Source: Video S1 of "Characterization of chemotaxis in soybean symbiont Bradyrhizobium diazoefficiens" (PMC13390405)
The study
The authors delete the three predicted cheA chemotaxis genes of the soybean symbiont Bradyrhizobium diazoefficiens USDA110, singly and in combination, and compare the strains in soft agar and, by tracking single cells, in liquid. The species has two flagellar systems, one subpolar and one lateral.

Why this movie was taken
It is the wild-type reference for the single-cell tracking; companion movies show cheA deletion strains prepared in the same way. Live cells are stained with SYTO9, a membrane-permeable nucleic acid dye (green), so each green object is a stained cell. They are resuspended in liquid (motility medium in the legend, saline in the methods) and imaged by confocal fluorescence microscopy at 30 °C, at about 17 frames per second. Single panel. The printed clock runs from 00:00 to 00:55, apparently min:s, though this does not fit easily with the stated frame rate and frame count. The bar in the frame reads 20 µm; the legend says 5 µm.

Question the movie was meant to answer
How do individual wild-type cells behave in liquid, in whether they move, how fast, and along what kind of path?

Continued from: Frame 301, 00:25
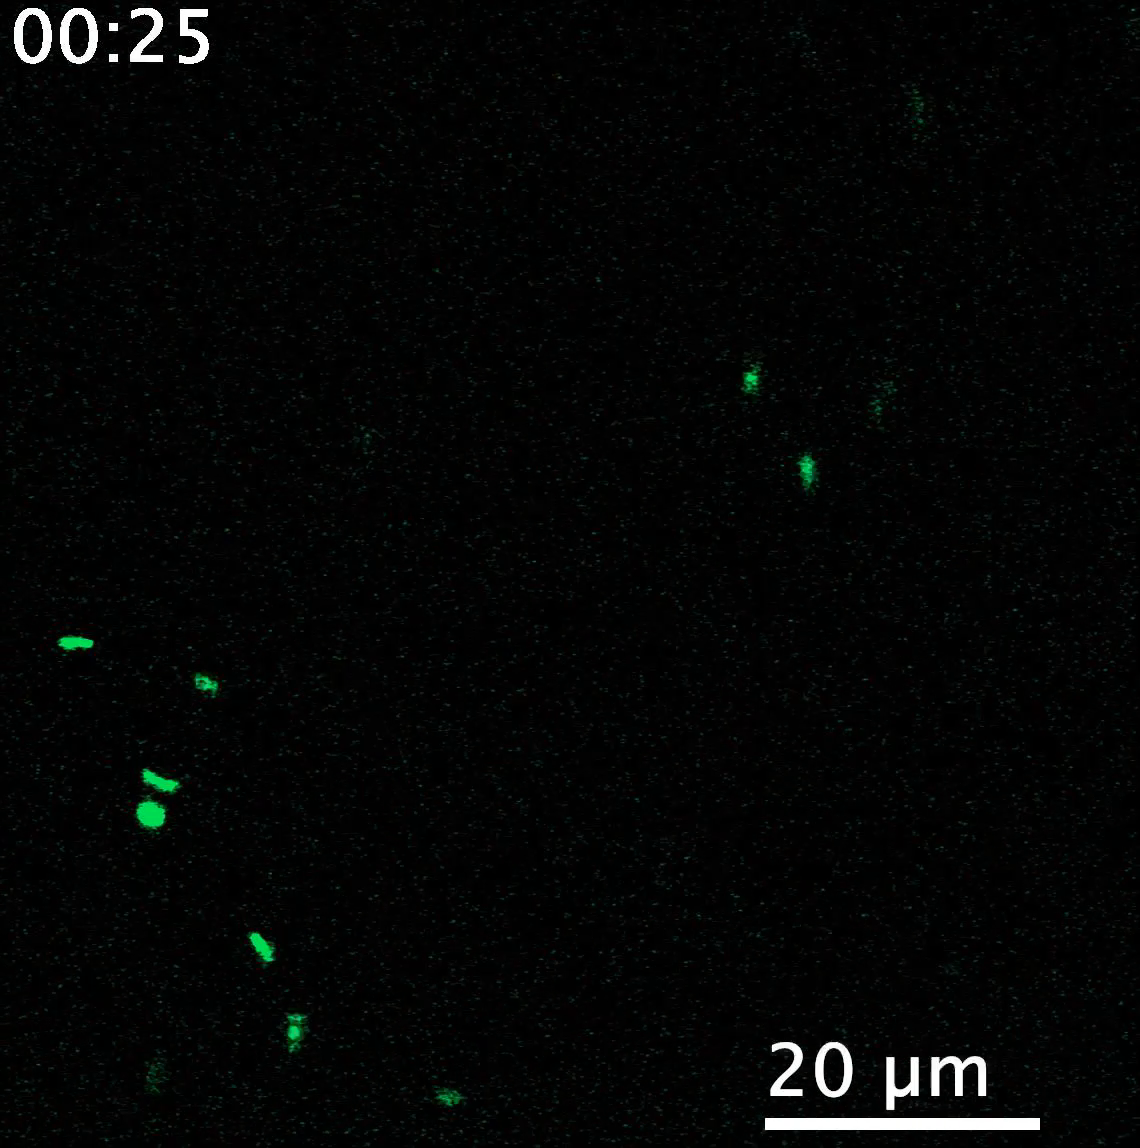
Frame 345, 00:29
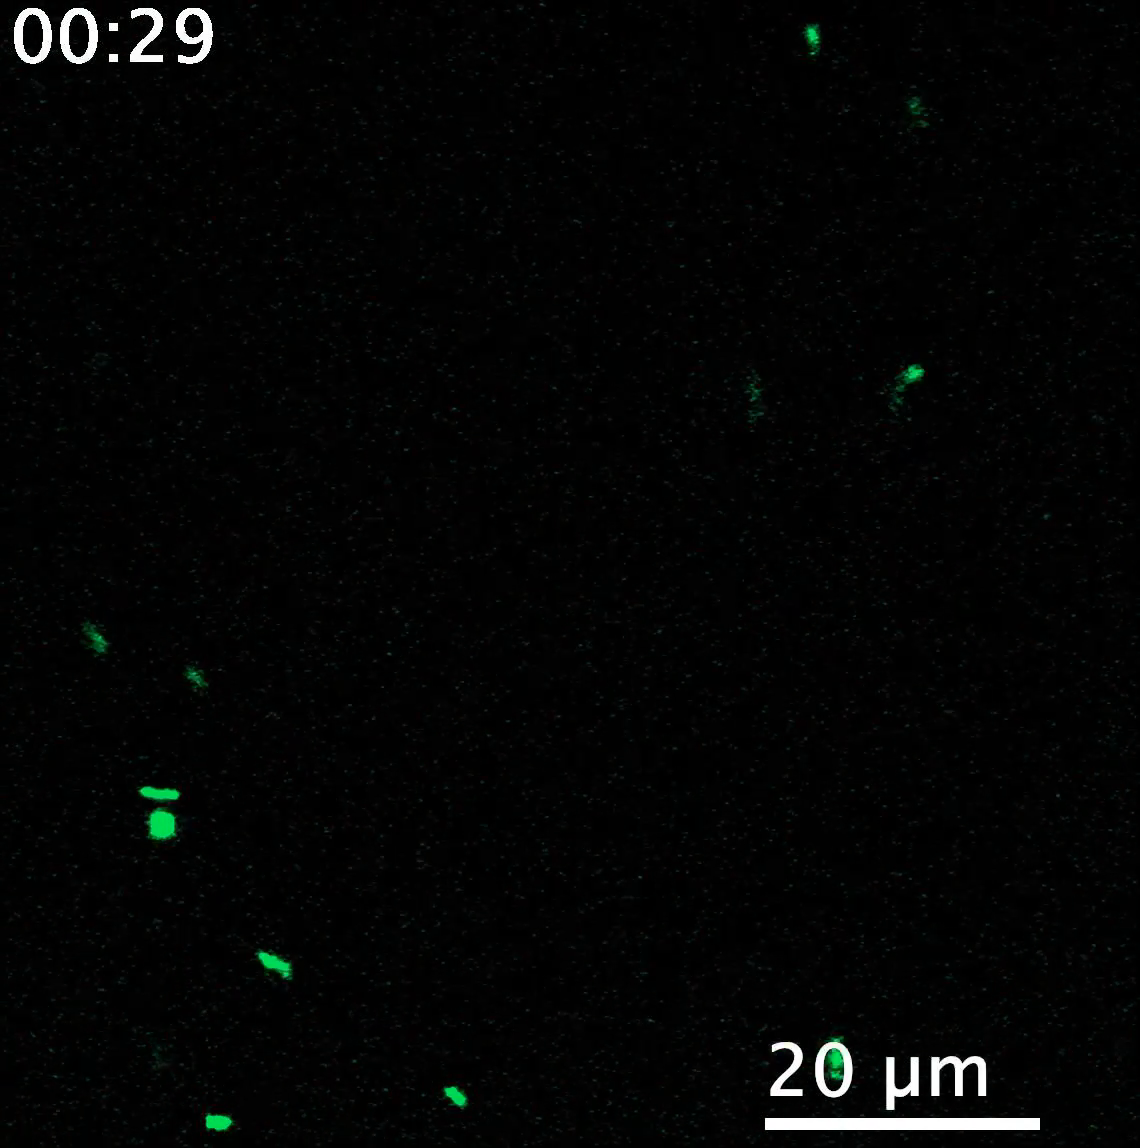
Swimming stays intermittent at this depth, and most slow cells prove to be non-swimmers seen through small changes in depth. The fast runner of 00:25 keeps its pace while dimming, covers about 7 µm more and reaches the lower edge within about 0.4 s. A cell then appears near the same place, about 5 µm back from the edge, and moves slowly inward; it could be the runner after a reversal out of view, or a second cell.

On the right, one wild-type cell moves about 3–4 µm sideways, then about 4 µm up at roughly a right angle, averaging near 6 µm/s by the clock. That exceeds Brownian motion and suggests flagellar reorientation, but the cell dims and then merges with a faint slow neighbour, so its identity is lost. A cell at the right edge appears once, and two newcomers lie near the lower edge at 00:29; their motion is unresolved.

Two faint cells, near the top and lower edges, brighten within about 1 µm, while the leftmost rod dims in place. The bright pair again shifts together by about 1 µm, keeping its spacing even as the rod tilts, which favours a loose link.

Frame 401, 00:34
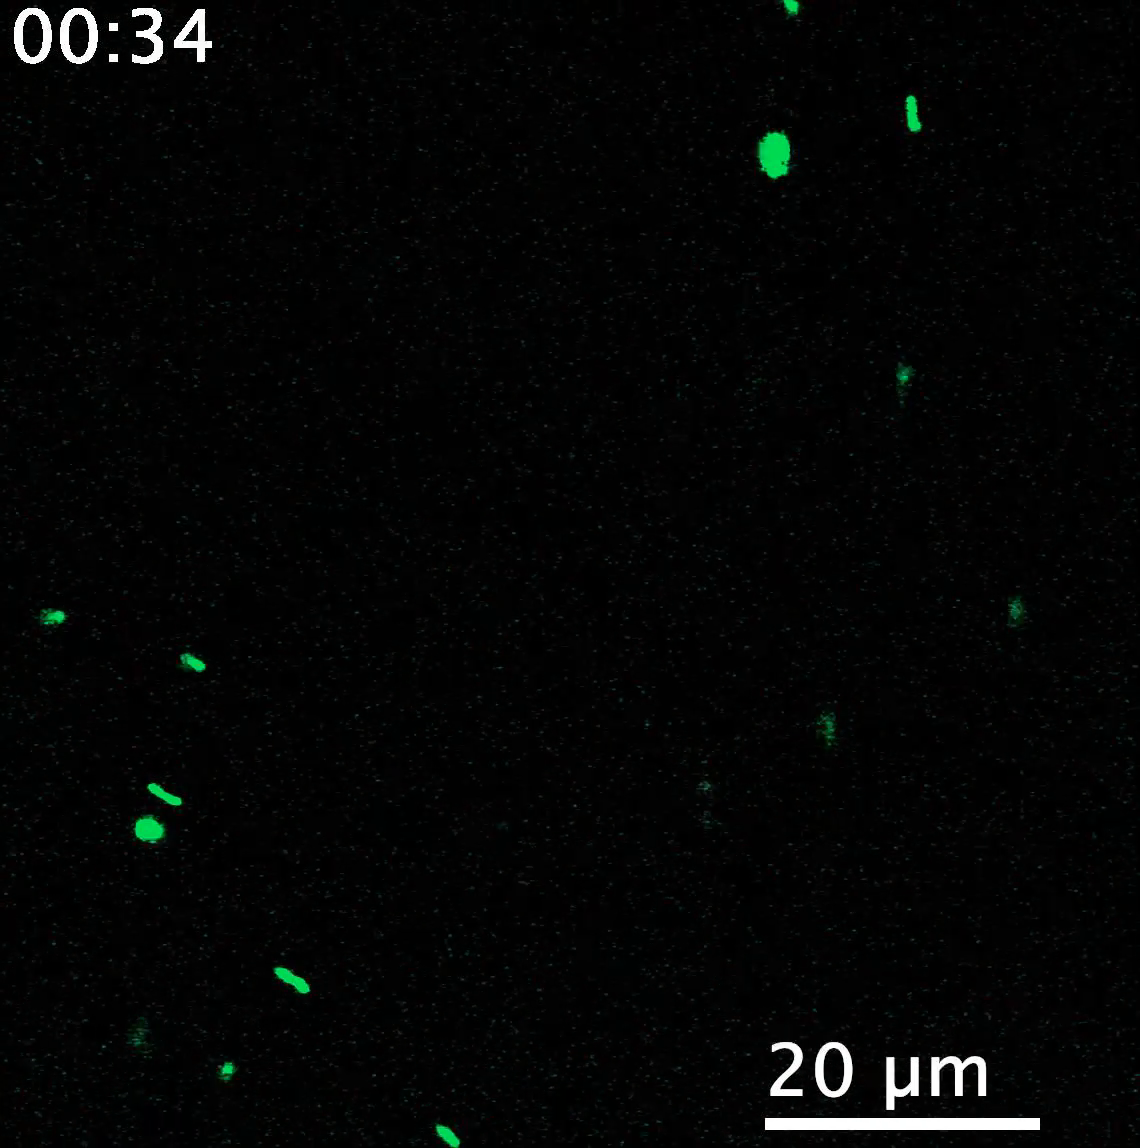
The longest-lasting track so far comes from a slow wild-type swimmer, probably under flagellar thrust. The cell over the scale label at 00:29 climbs the right side in regular steps, veers gently right and then left without an obvious halt, and lies just right of centre at 00:34. It covers about 25 µm net in 5 s, roughly 5–7 µm/s in the plane. Nearby non-swimmers move far less, so flow is unlikely. Swimmers therefore vary several-fold in speed.

A large, bright, out-of-focus cell enters at the right edge near 00:32 and runs about 20 µm leftward along the top at roughly 20 µm/s by the clock (30 µm/s at the stated frame rate). It slows there, turns downward and holds within about 2–3 µm for most of a second as it comes into focus, then begins to move down and left at 00:34. A run, a pause and a redirected start are likely in this one cell. Another crosses about 12 µm along the lower edge at a similar speed.

The merged right-hand cell only fades and rebrightens in place, leaving its 00:29 turn doubtful. The leftmost cell drifts about 3 µm, as a free non-swimmer could. The bright pair shifts slightly in opposite senses, but its spacing has stayed within about 1.6–3 µm since the start, so a loose link that tilts remains likely.

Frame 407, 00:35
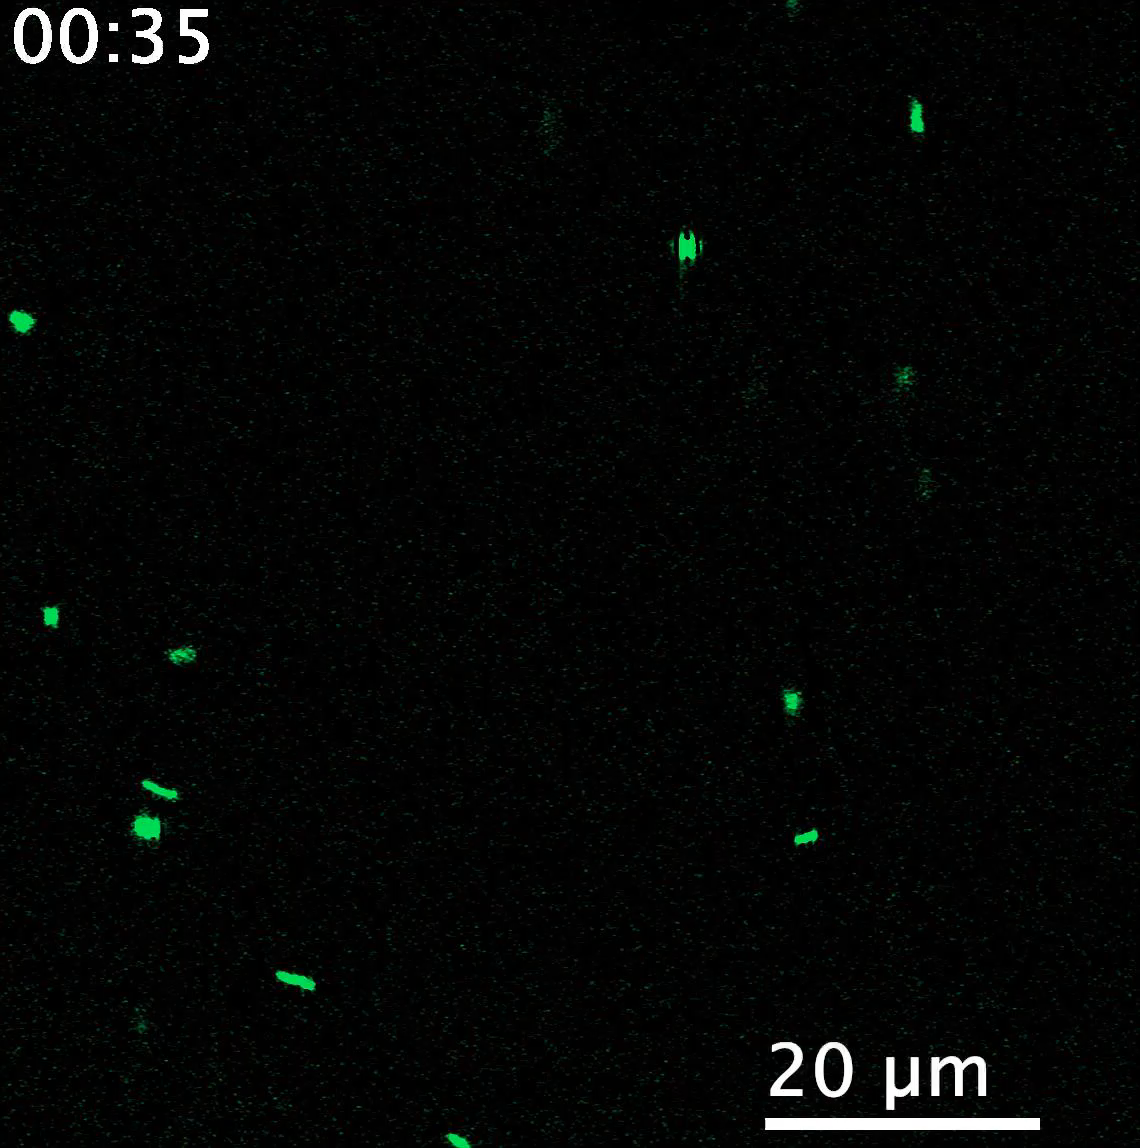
At least three wild-type cells swim at once, probably under their own flagellar thrust. The large bright cell near the top runs about 9 µm down and left on a gently curving path in near-equal steps. A faint cell climbs about 11 µm up and left from the right side, and another travels about 8 µm rightward and slightly down, sharpening into a rod as it enters focus. The differing directions and the nearly stationary slow rods argue strongly against flow.

No sharp turn or stop appears in these runs, which are too brief to show how often CheA signalling reorients them. They last about 0.5 s by the clock, or 0.35 s at the stated frame rate, giving roughly 15–21 µm/s by the clock or 23–31 µm/s at that rate, the same range as the earlier clear runs. The slow swimmer moves about 3 µm meanwhile, near 6 µm/s by the clock, so it remains several-fold slower than its neighbours.

The large bright object's steady run makes a passive clump unlikely; its shrinking profile probably reflects tilt or depth.

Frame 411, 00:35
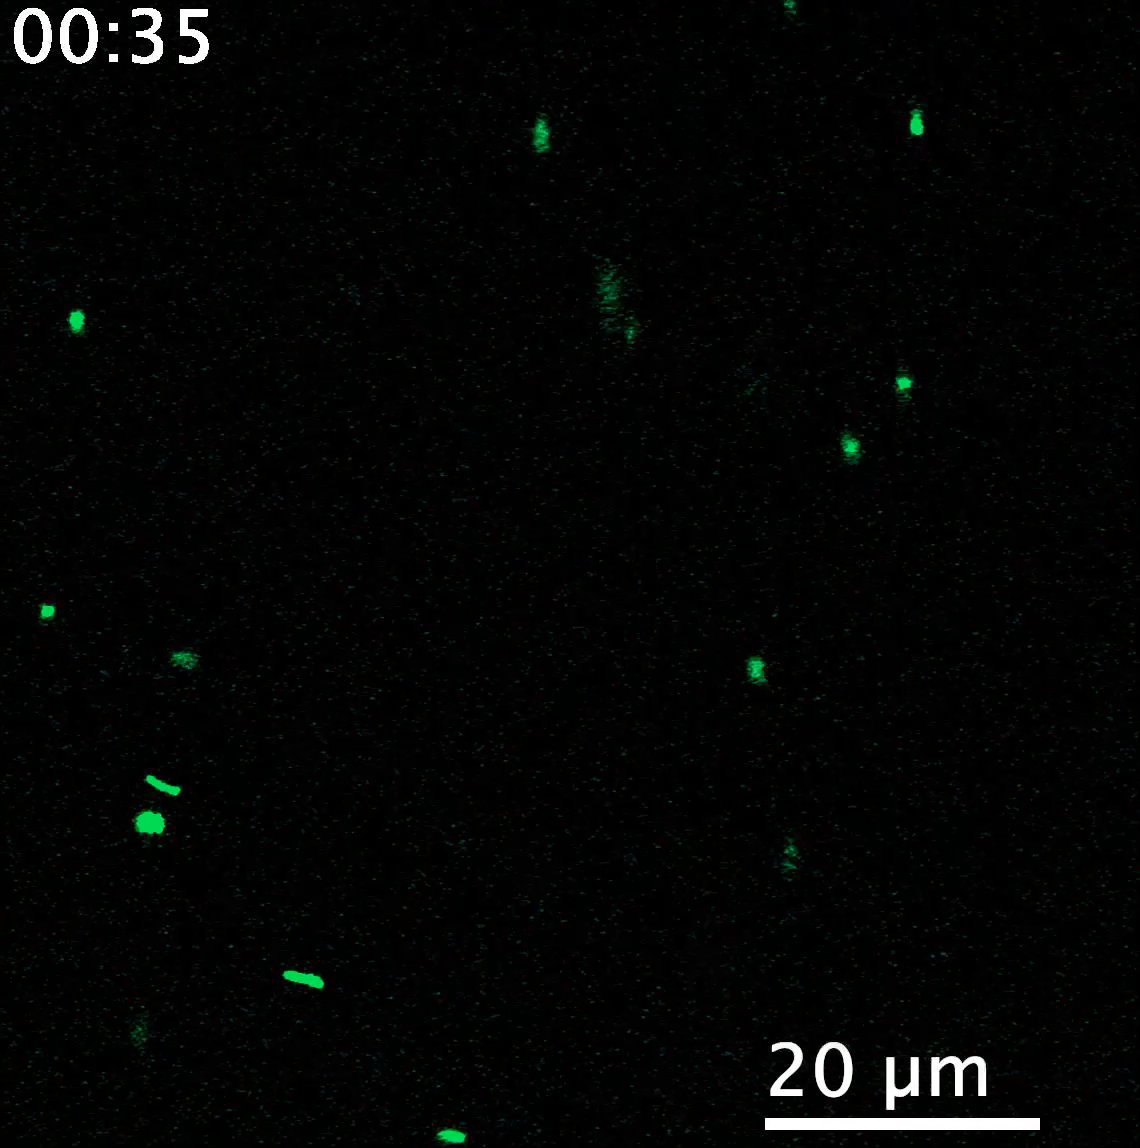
Wild-type swimmers now show steady runs and two interruptions, probably flagellar motors being slowed or redirected. About 0.34 s pass by the clock, or 0.24 s at the stated frame rate. The large bright cell and the climbing cell at right each advance about 6 µm in near-equal steps, roughly 18–19 µm/s by the clock or 26–27 µm/s at the stated rate. The climber's rod axis lies along its path when sharpest, as expected of a swimmer.

The slow swimmer covers 3.5 µm up and left, about 10 µm/s by the clock, a little faster than its earlier average.

The cell at the left edge moves about 4 µm inward, then halts. The rightward runner slows to under 1 µm, then goes about 2 µm back to the left, fading. Brownian motion in this time is only about half a micrometre and no other cell lies beside it, so a stop followed by a reversal is likely. In other work, wild-type B. diazoefficiens changes direction in liquid mainly by run–reverse events [PMC4823718]. CheA control cannot be judged without the deletion strains.

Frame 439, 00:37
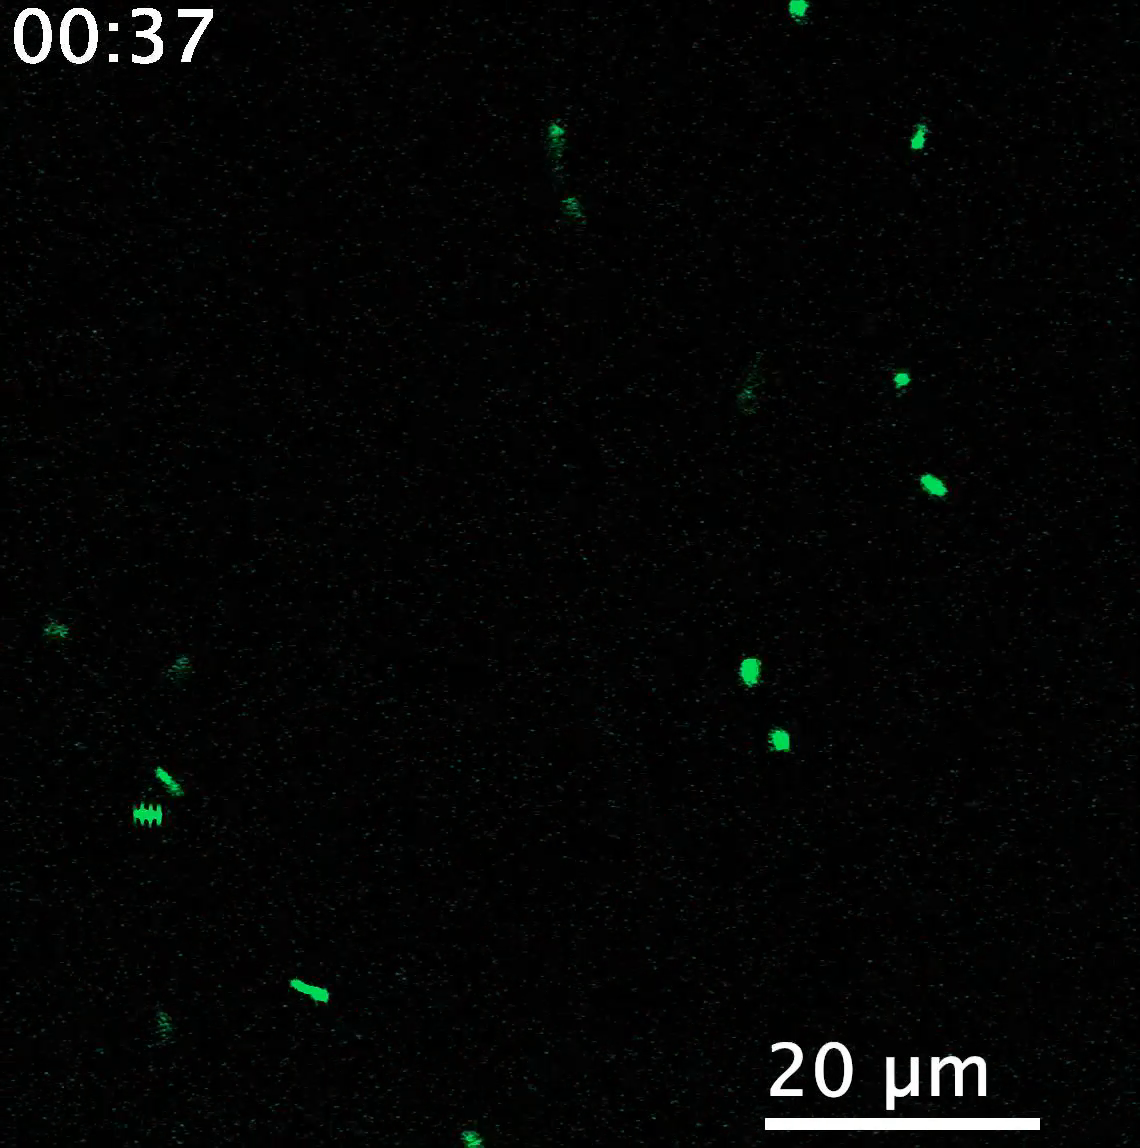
One wild-type cell makes the best-sampled run so far, probably under steady flagellar thrust. It enters faintly at the left edge, sharpens into a rod lying along its path, and crosses about 40 µm on a gently curving line in near-equal steps, with no visible stop or sharp turn. It is probably the faint cell now just below the slow cell near the top. By the clock its speed is about 20 µm/s, or 29 µm/s at the stated frame rate; smooth wild-type runs averaged 28.8 µm/s in an earlier tracking study [PMC4823718].

The large bright cell runs on about 17 µm down and left before fading, and a third swims in about 9 µm from the right, near 18 µm/s by the clock. The reversed runner goes about 2 µm farther back to the left and is lost. The slow swimmer that had climbed from the scale label now stops: it stays within about 1 µm for roughly two seconds, less than its own swimming would cover in a quarter of a second, so its thrust has probably ceased. Another cell descends only about 8 µm in two seconds past it, swimming slowly or partly in depth. At left, a cell enters fast for about 9 µm, halts and then lies about 4 µm back, suggesting a reversal, though another cell passed close by.

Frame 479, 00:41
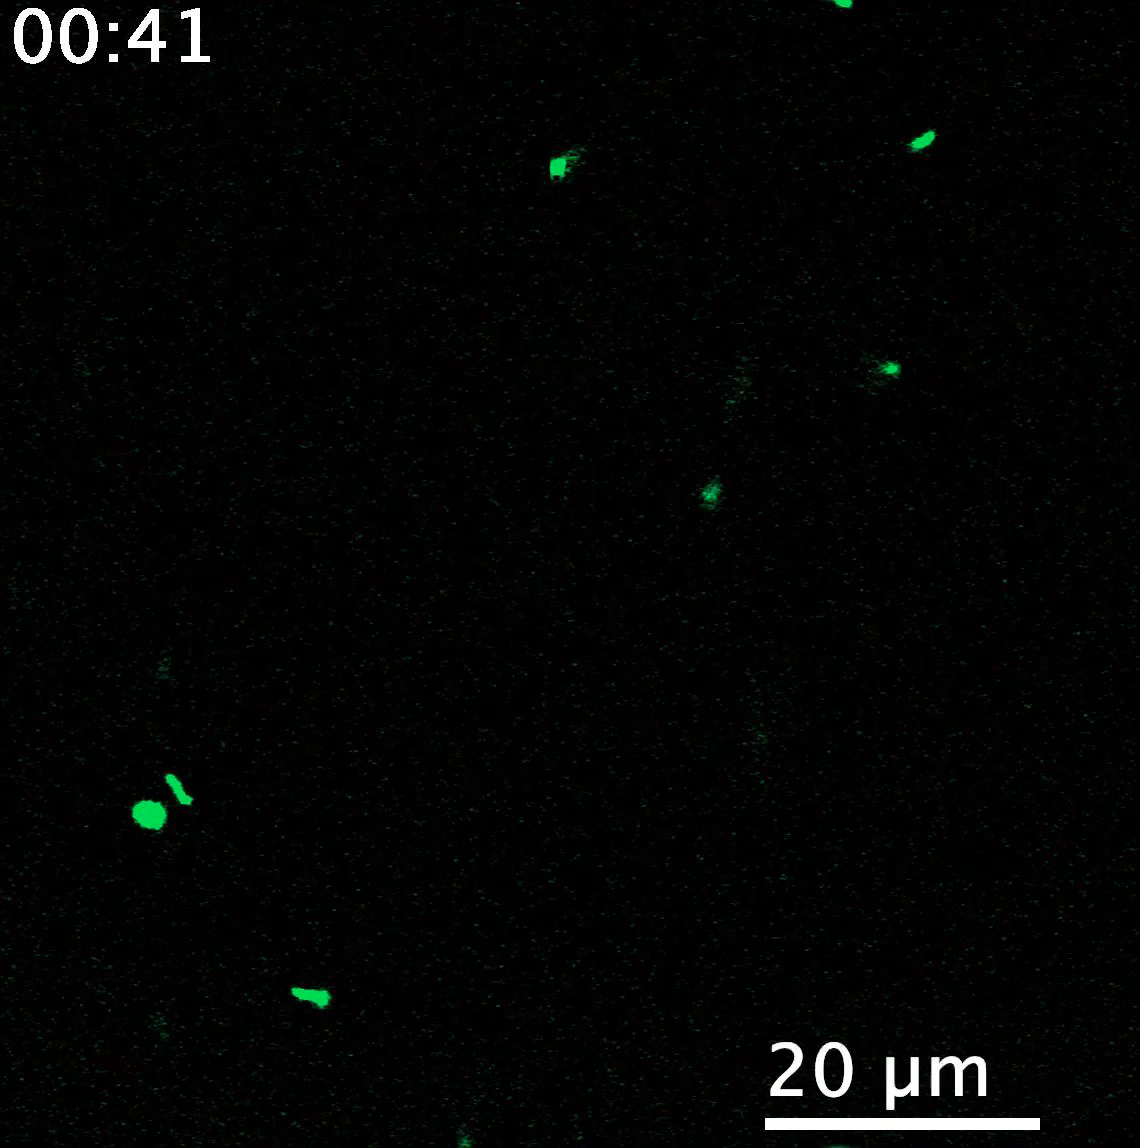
Swimming is intermittent again: the few wild-type swimmers leave the optical section, and mostly slow cells remain. The swimmer at right and the faint end of the earlier 40 µm run are gone within about half a second, while the slow cell beside that run stays. Near the upper left, one cell appears and exits through the top edge after about 12 µm, roughly 18 µm/s by the clock, or 26 µm/s at the stated frame rate.

Just right of centre, the cell that had stopped starts moving again: it and its neighbour each shift about 3–4 µm in half a second, more than Brownian motion predicts, so their flagella are probably turning. A third, faint cell meanwhile runs in about 12 µm from the left at roughly 14 µm/s by the clock and ends about 2 µm from the neighbour. The two bright bodies lie close together, one a rod crosswise to the other, and are then lost to focus. The meeting of separate cells explains this cluster without any turn.

The top-edge cell drifts about 3 µm, compatible with diffusion, while the left-hand bright pair keeps close spacing, leaving a loose link possible.

